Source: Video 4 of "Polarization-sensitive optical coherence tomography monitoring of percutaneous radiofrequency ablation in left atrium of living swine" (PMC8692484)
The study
The authors built a catheter combining radiofrequency ablation with polarization-sensitive optical coherence tomography (PSOCT). They image the left atrial wall in living, anaesthetised healthy pigs while heating it, and compare the images with tissue staining after heart excision.

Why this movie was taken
It is one of two in vivo example ablations, most likely the site near the left pulmonary vein (the other is in the left atrial appendage; the file does not label the site). Top left: structural image (grey, intensity SNR, 0-40 dB). Top right: net retardance, the effect of birefringence accumulated through depth (blue low, red high, 0-2.5 rad). Aligned muscle is birefringent. Bottom: a plot of depth (µm) against time, filled in as the movie runs; colour is birefringence averaged across A-lines (blue low, yellow high), and the white curve is birefringence averaged over the myocardial wall (right axis, ×10^-3). Printed clock 1 to 60 s; no lateral scale bar.

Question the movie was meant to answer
Does the birefringence of the atrial wall change during ablation and, if so, when and at which depths?

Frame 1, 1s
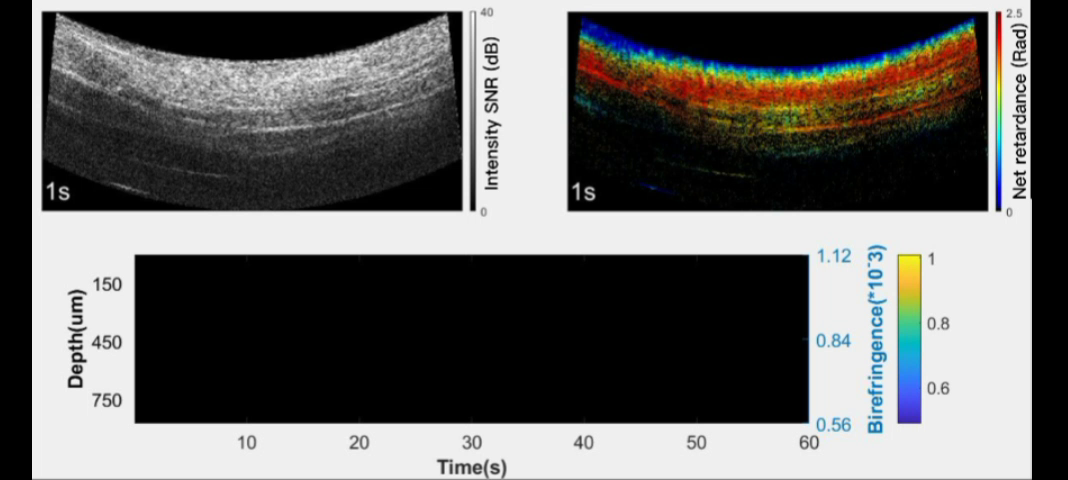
The left atrial wall appears intact and strongly ordered at the catheter tip, with little sign yet of thermal injury. This wall is a thin stack: endocardium of endothelium, collagen and elastin facing the blood, then sheets of cardiomyocytes, then epicardial connective tissue and fat. Each myocyte is packed with parallel myosin and actin filaments, which shorten the cell at every beat and also make muscle birefringent; aligned collagen adds to the signal.

Across most of the wall, net retardance is low at the endocardial surface, climbs quickly to a high band just below it, and becomes mixed deeper down. The climb fits light accumulating delay through aligned muscle. At one extreme flank the low layer is already thicker, perhaps a thicker endocardium or muscle whose fibres run along the light's polarization. The deeper mixture could reflect sheets of differing fibre orientation, phase wrapping or weakening signal. Thin bright layers deeper in the wall are probably connective-tissue planes.

Radiofrequency current heats the wall resistively near the electrode, with conduction carrying heat deeper. In other work about 50 °C permanently injures myocardium (PMC7922285); in pork muscle myosin denatures near 54-58 °C, collagen near 65-67 °C and actin near 80-83 °C (PMC10417705). Birefringence should then fall. The depth-time plot is still empty, so this frame gives no birefringence baseline, and it does not show whether current is on.

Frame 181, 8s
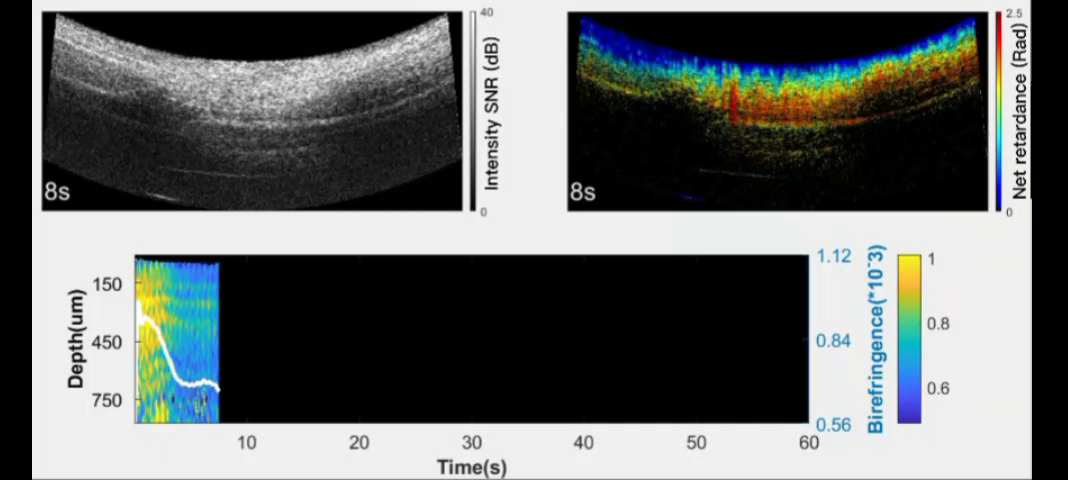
The atrial wall is losing much of its molecular alignment within seconds, as expected if radiofrequency heating has begun. Wall-averaged birefringence holds near 0.91 ×10⁻³ for about 1.5 s, is half-way down by 3 s, and levels near 0.69 by 4.5 s. Myosin is probably denaturing first; collagen and then actin need more heat in pork muscle (PMC10417705), so either could carry the remaining signal.

Birefringence falls almost together through the sampled wall, each depth reaching half its loss between about 2.4 and 3.4 s without the surface leading. Modest bands persist around 200-400 µm. In other work resistive heating reaches about 1 mm from the electrode (PMC7922285), enough to heat this sampled depth directly.

The loss is also broad from side to side: retardance just beneath the endocardium falls by about 30% across the centre and one flank between 2.5 and 5 s. The other flank held a low-retardance layer from the start and weakens further, so its contrast with the centre is partly older structure. That sector also slides toward the centre, along with a deep reflection that probably belongs to the catheter, so the imaged window is probably turning.

The better-preserved flank dims near 6.5 s and recovers, which suggests a brief change of contact. Deep layers flash about twice a second, probably with the heartbeat.

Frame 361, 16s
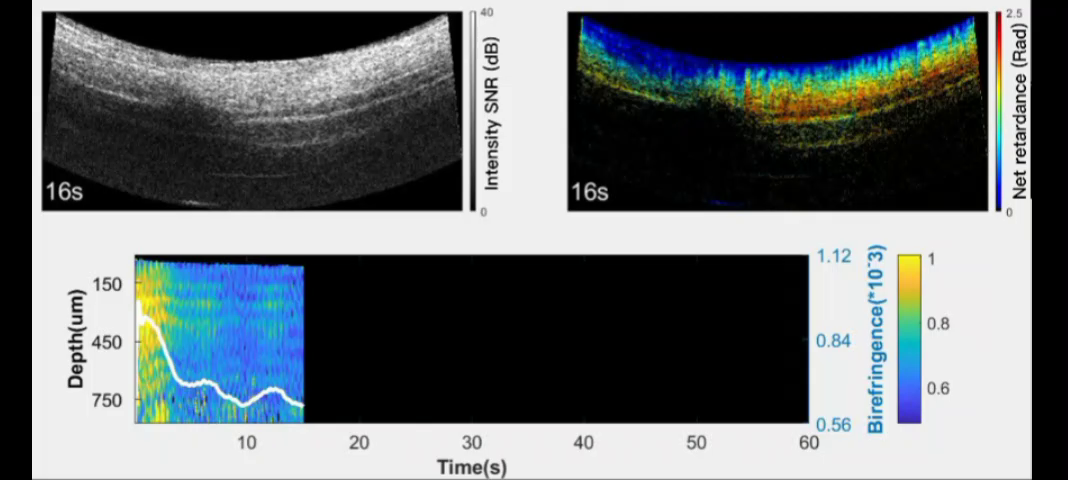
The atrial wall has passed its rapid loss of order and now changes only slightly. Average birefringence slides from about 0.69 to 0.62 ×10⁻³ between roughly 7 and 10 s, rises to about 0.67 near 12.5 s, then returns to about 0.61. Most heat-sensitive myofilament order was probably lost in the first drop, leaving a smaller fraction to denature.

Coagulated proteins would not realign within seconds, so the rebound is unlikely to be healing. Birefringence from about 150 to 480 µm rises and falls with it. It follows the small crest near 6.3 s by about 6 s, and at both crests the better-preserved flank dims just beneath the endocardium. Breathing probably tilts the wall against the probe and changes which muscle is sampled.

The centre still accumulates retardance, so alignment is not abolished there. Bright deeper layers also persist, so gross layering survives despite molecular disorder. The low-retardance sector persists and has slid further toward the centre. At 14 s it and the layers below it brighten only for part of one heartbeat: such flashes recur every 0.5 s, about 120 a minute, as each beat briefly moves the wall. The sector's low retardance is therefore a steady feature of that tissue, with heartbeat added on top.

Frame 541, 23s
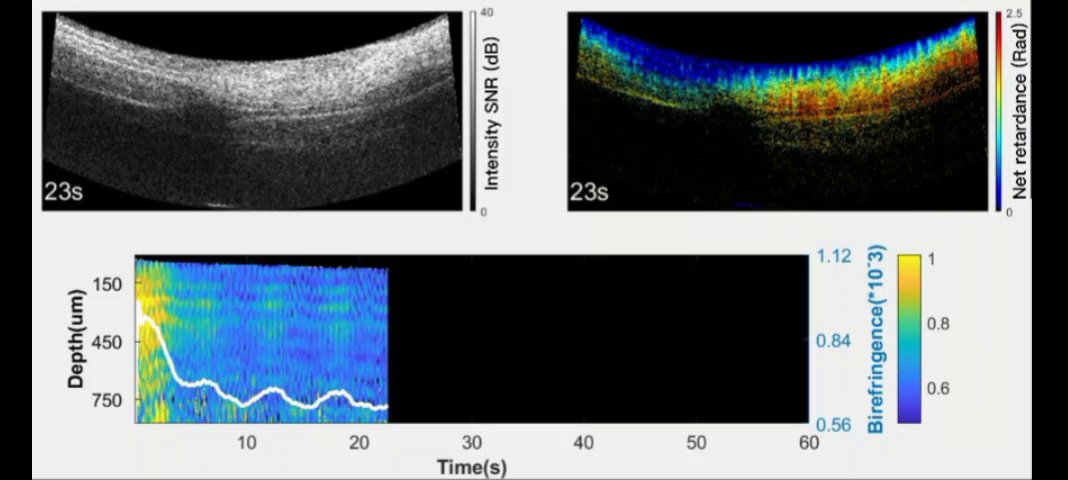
The atrial wall has almost reached a floor: little further alignment is lost, and a regular mechanical rhythm now dominates. Average birefringence rises from about 0.61 to 0.66 ×10⁻³ near 18 s, then settles near 0.61. That third crest again follows the last by about 6 s, or ten cycles a minute, which strengthens the breathing explanation and fits the mechanical ventilation used in related swine work (PMC7210786). Successive crests shrink, roughly 0.69, 0.67 and 0.66, so a small residual loss may continue beneath the motion. However, the better-preserved flank also dims less at each crest, so a steadier contact could explain the shrinking too.

The bands of stronger birefringence return with the crest but slightly deeper, while the upper limit of sampled tissue has also drifted about 40 µm deeper since the start. Changing contact or heat-induced tissue deformation could explain this.

The low-retardance sector keeps sliding toward the centre, and tissue with a clearer retardance climb begins to enter at its outer edge. The centre still accumulates high retardance. Deep layers under the weak sector continue to flash about twice a second, which is why it regains some climb at 17 s near a trough of the average: heartbeat and breathing act separately.

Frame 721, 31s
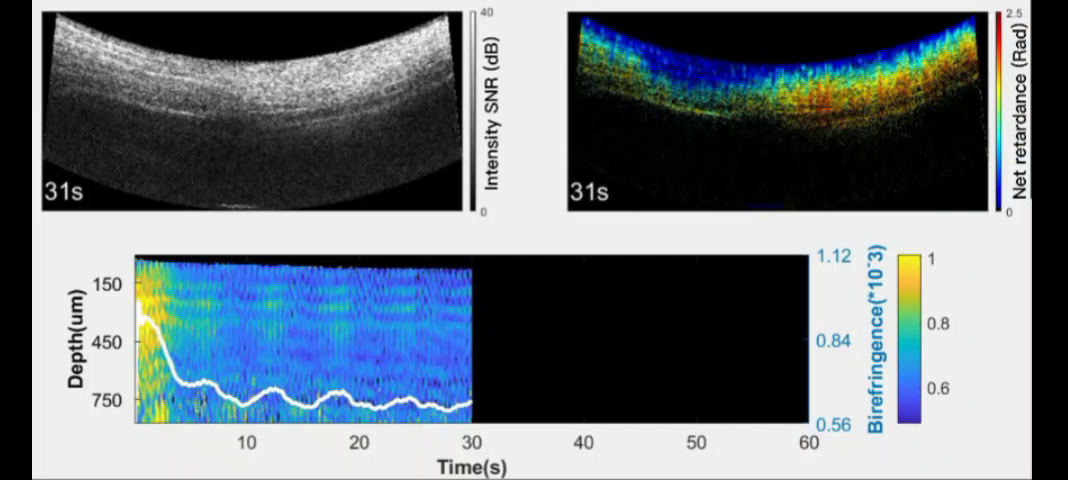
The atrial wall stays near its birefringence floor, and breathing moves the average less with each cycle. A fourth crest arrives on the same 6 s rhythm, near 24.5 s, reaching only about 0.64 ×10⁻³. The average then sinks to about 0.60 near 28 s and is back at about 0.625 by 30 s.

Crests have fallen faster than troughs since the steep drop. Heat may be disordering the better-preserved muscle that breathing carries under the probe, while the troughs sample tissue already largely denatured. The dimming of the better flank at each crest has shrunk in parallel, from strong at the first two to slight now, so steadier contact or stiffening, coagulated tissue is at least as likely.

The shrinking has no clear depth pattern: tissue near 180-280 µm and near 400 µm rises together at this crest, and both rise less than before.

High retardance still accumulates from just beyond the centre toward the better-preserved flank, so residual order persists, whether in filaments or collagen. The low-retardance sector has now slid to reach the centre, keeping its form, with moderately ordered tissue following behind it. Its boundary moves with the probable catheter reflection, so this is mainly a turning view and does not show injury spreading sideways.

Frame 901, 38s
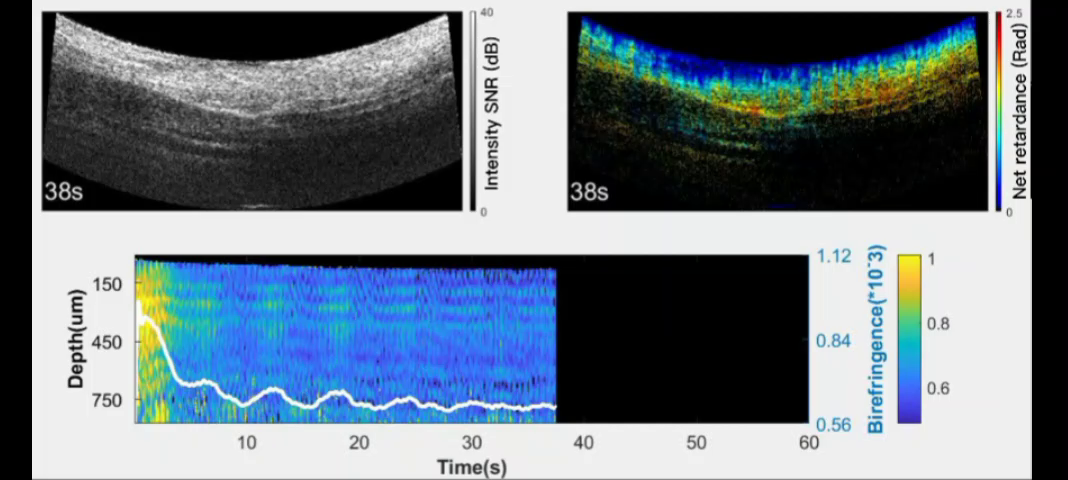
The atrial wall has reached a plateau, with essentially no further net loss of order. Average birefringence crests near 0.625 ×10⁻³ at 30 s, then stays at about 0.605-0.615 ×10⁻³, no lower than earlier troughs. Heat-sensitive myosin has probably disordered by now, and what remains may be collagen, actin or partly ordered, coagulated muscle. A flat average cannot show whether heating continues.

Breathing still carries tissue past the probe: bands near 180-280 µm return around 36 s on the 6 s rhythm, but faintly, and the average barely responds. The muscle is not uniformly disordered, because the sector with little retardance, now around the centre, lies beside a flank that still climbs steeply. Damped motion or steadier contact therefore explains the weak swing better.

The heartbeat remains clear. Every 0.5 s the wall shifts for about a tenth of a second, the weak sector gains some retardance and deeper layers flash into view; the changes between 33, 34, 36, 37 and 38 s sample different moments of this beat. Coagulated protein cannot reorder that fast. Beneath the flicker the low-retardance sector is continuous with the weak flank seen at the start, displaced as the view turns. Those returning layers show that gross laminar structure survives the molecular damage.

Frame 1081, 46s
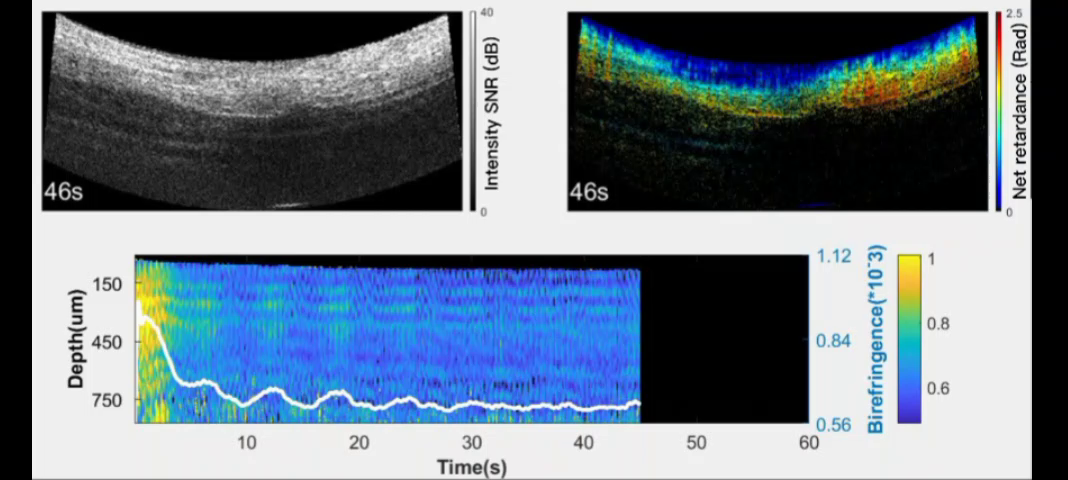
The atrial wall holds its plateau, and its remaining order is sharply uneven from side to side. Average birefringence stays near 0.60-0.625 ×10⁻³, while the centre shows a thick low-retardance layer beneath the endocardium, gaining retardance mainly at its base. This is the weak sector that began at one flank: it has been sliding since the start at a nearly steady pace and has now reached the middle of the view. The better-preserved flank still climbs steeply, and tissue entering behind the sector climbs too.

The sector therefore is neither a new central injury nor a catheter newly settled on other muscle. It existed, though narrower in view, before the steep drop, so a thicker endocardium or fibres running along the light's polarization could explain much of it. Heat probably lowered its retardance further, but the movie cannot apportion the two.

The bands near 180-300 µm strengthen around 41-42 s without lifting the average, whereas the crest near 44.5 s comes with stronger birefringence at about 320-650 µm. Breathing now redistributes residual signal among depths. Heartbeat flashes of deep layers weaken between about 40 and 43 s, then return strongly from 43.5 s, so loss of deep signal is not lasting damage.

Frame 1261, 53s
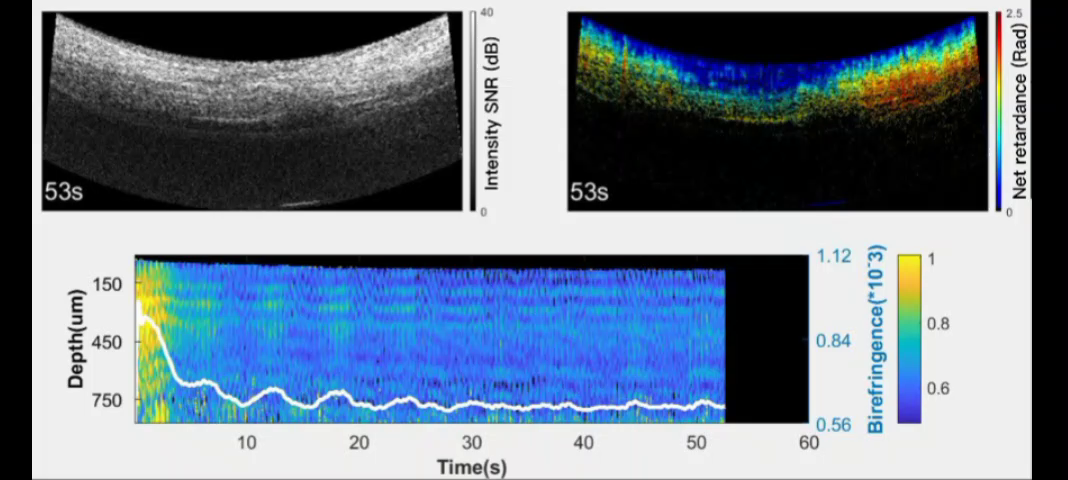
The atrial wall remains on its plateau, so almost 50 s after the steep drop no further net loss of order is resolved. Average birefringence stays near 0.61 ×10⁻³, with small crests of about 0.625-0.63 near 44.5 and 50.5 s. Those crests keep the 6 s breathing rhythm but have stopped shrinking, which weakens my idea that heat was steadily disordering the muscle that each breath carries in.

Their source is also deeper than in the first half-minute: tissue from about 320 to 650 µm strengthens with both crests, whereas the 180-280 µm bands now run almost continuously and barely follow them. Deeper muscle or collagen may keep more order, though weak signal there makes this tentative. Because the view has turned by a large part of its width since the start, different tissue may also simply be under the beam.

The low-retardance sector spans the centre, between two flanks that both accumulate more retardance. It keeps its width and its low value as it slides, which argues against passing motion, but not between locally disordered myofilaments and differently oriented or more fibrous tissue. At every heartbeat, deep layers under it flash into view, most strongly around 48-51 s.

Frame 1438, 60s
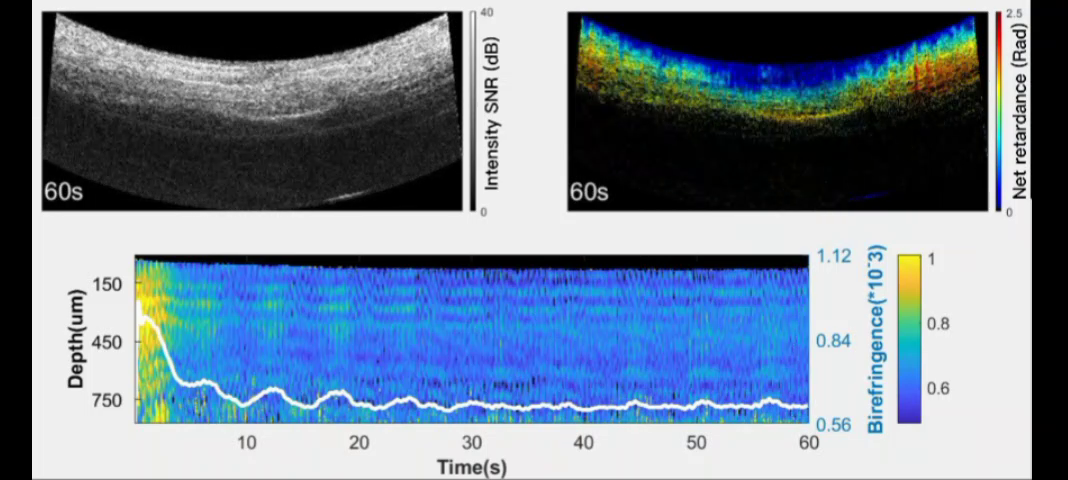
The atrial wall ends on its plateau, with no recovery of order: a crest of about 0.63 ×10⁻³ near 56.5 s keeps the 6 s breathing rhythm, then the average returns to about 0.61. Three similar late crests, with tissue at about 320-650 µm strengthening each time, suggest that each breath brings the same residually ordered muscle or collagen under the probe.

At 57-58 s thin layers well below the main wall still flash up twice a second with the heartbeat, perhaps epicardial or neighbouring connective tissue. Light can therefore still cross the treated wall, so deep signal loss is not fixed coagulation. The low-retardance sector persists at unchanged width, now sliding beyond the centre, while the tissue that has entered behind it shows a clearer climb. That is new tissue coming into view, not the original weak flank recovering.

Overall, average birefringence fell by about a third, mostly between 1.5 and 4.5 s, across the sampled depths and most of the width. That fits rapid myofilament denaturation. The wall's layers stayed in view through the drop, so complete loss of contact is unlikely, although a smaller change of contact could contribute. Neither cell death nor a full-thickness lesion is shown here; those need tissue staining.

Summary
The atrial wall is a thin stack of endocardium, cardiomyocyte sheets and epicardial tissue. Parallel actin and myosin, with some aligned collagen, make it birefringent, and in other work heat abolishes that order. At 1 s retardance climbs steeply beneath most of the endocardium, as expected of aligned muscle; one flank is already weak. Wall-averaged birefringence falls from about 0.91 to 0.69 ×10⁻³ between 1.5 and 4.5 s, probably as myosin denatures, and slips to about 0.62 by 10 s. Crests about 6 s apart, probably breathing, shrink from about 0.67 at 12.5 s to 0.62-0.64 after 24 s, leaving a plateau near 0.61 until 60 s. A second rhythm, about 120 a minute and probably the heartbeat, briefly moves the wall and flashes deeper layers into view, so gross layering survives while molecular order falls. The imaged window slowly turns: the weak sector slides from one flank to past the centre without changing its form. The residual may be collagen, actin, partly ordered muscle or measurement noise.

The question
Yes: birefringence falls by about a third, mostly between 1.5 and 4.5 s, with a smaller decline to 10 s and little net change after about 25 s. The 8 s and 16 s frames show the drop; 31, 46 and 60 s show the plateau. The loss spans roughly 50-750 µm almost together, each depth reaching half its loss between about 2.4 and 3.4 s, and retardance falls by about 30% across most of the width too. Deeper values are too noisy to judge. The study's other ablation falls similarly, from about 1.0 to 0.73 ×10⁻³, but more slowly, over about 5-12 s. The movie answers when and where clearly, but why only partly. Current onset is unmarked, the baseline lasts under 2 s, and there is no unheated control of this site. In another clip from the study, retardance vanishes and returns within a second along with the wall's layering; here the layers stay visible, so complete contact loss is unlikely, though smaller changes could contribute. The movie cannot establish cell death or lesion depth.

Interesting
First, alignment falls through the wall without a resolved inward front. Resistive heating reaches about 1 mm in other work (PMC7922285), which could explain this, but retardance accumulates with depth, so superficial change may affect deeper estimates. I am moderately confident in the pattern, less in its cause. Depth-resolved temperature probes and varied power would test it.

Second, the 6 s crests shrink until about 25 s, then stay small. One flank dims at each of the first four crests, and that dimming shrinks in parallel, which favours steadying contact over heat disordering the muscle each breath brings in. I am confident of both rhythms, less of the cause of damping. Recording ventilation, ECG and contact force, with breath-holds and sham ablation, would separate these.

Third, residual order is uneven: a sector of low retardance, already at the edge of view before the drop, persists for the whole minute beside tissue with high retardance. It moves with a probable catheter reflection, so its slide across the view is mainly rotation, not a spreading lesion. Thicker endocardium, fibre orientation or uneven heating could explain its low signal; polarization imaging can miss fibres lying along or across the light's polarization (PMC7210786). Confidence is high that it persists, low about why. Registered optic-axis maps and matched collagen and viability staining would test it.

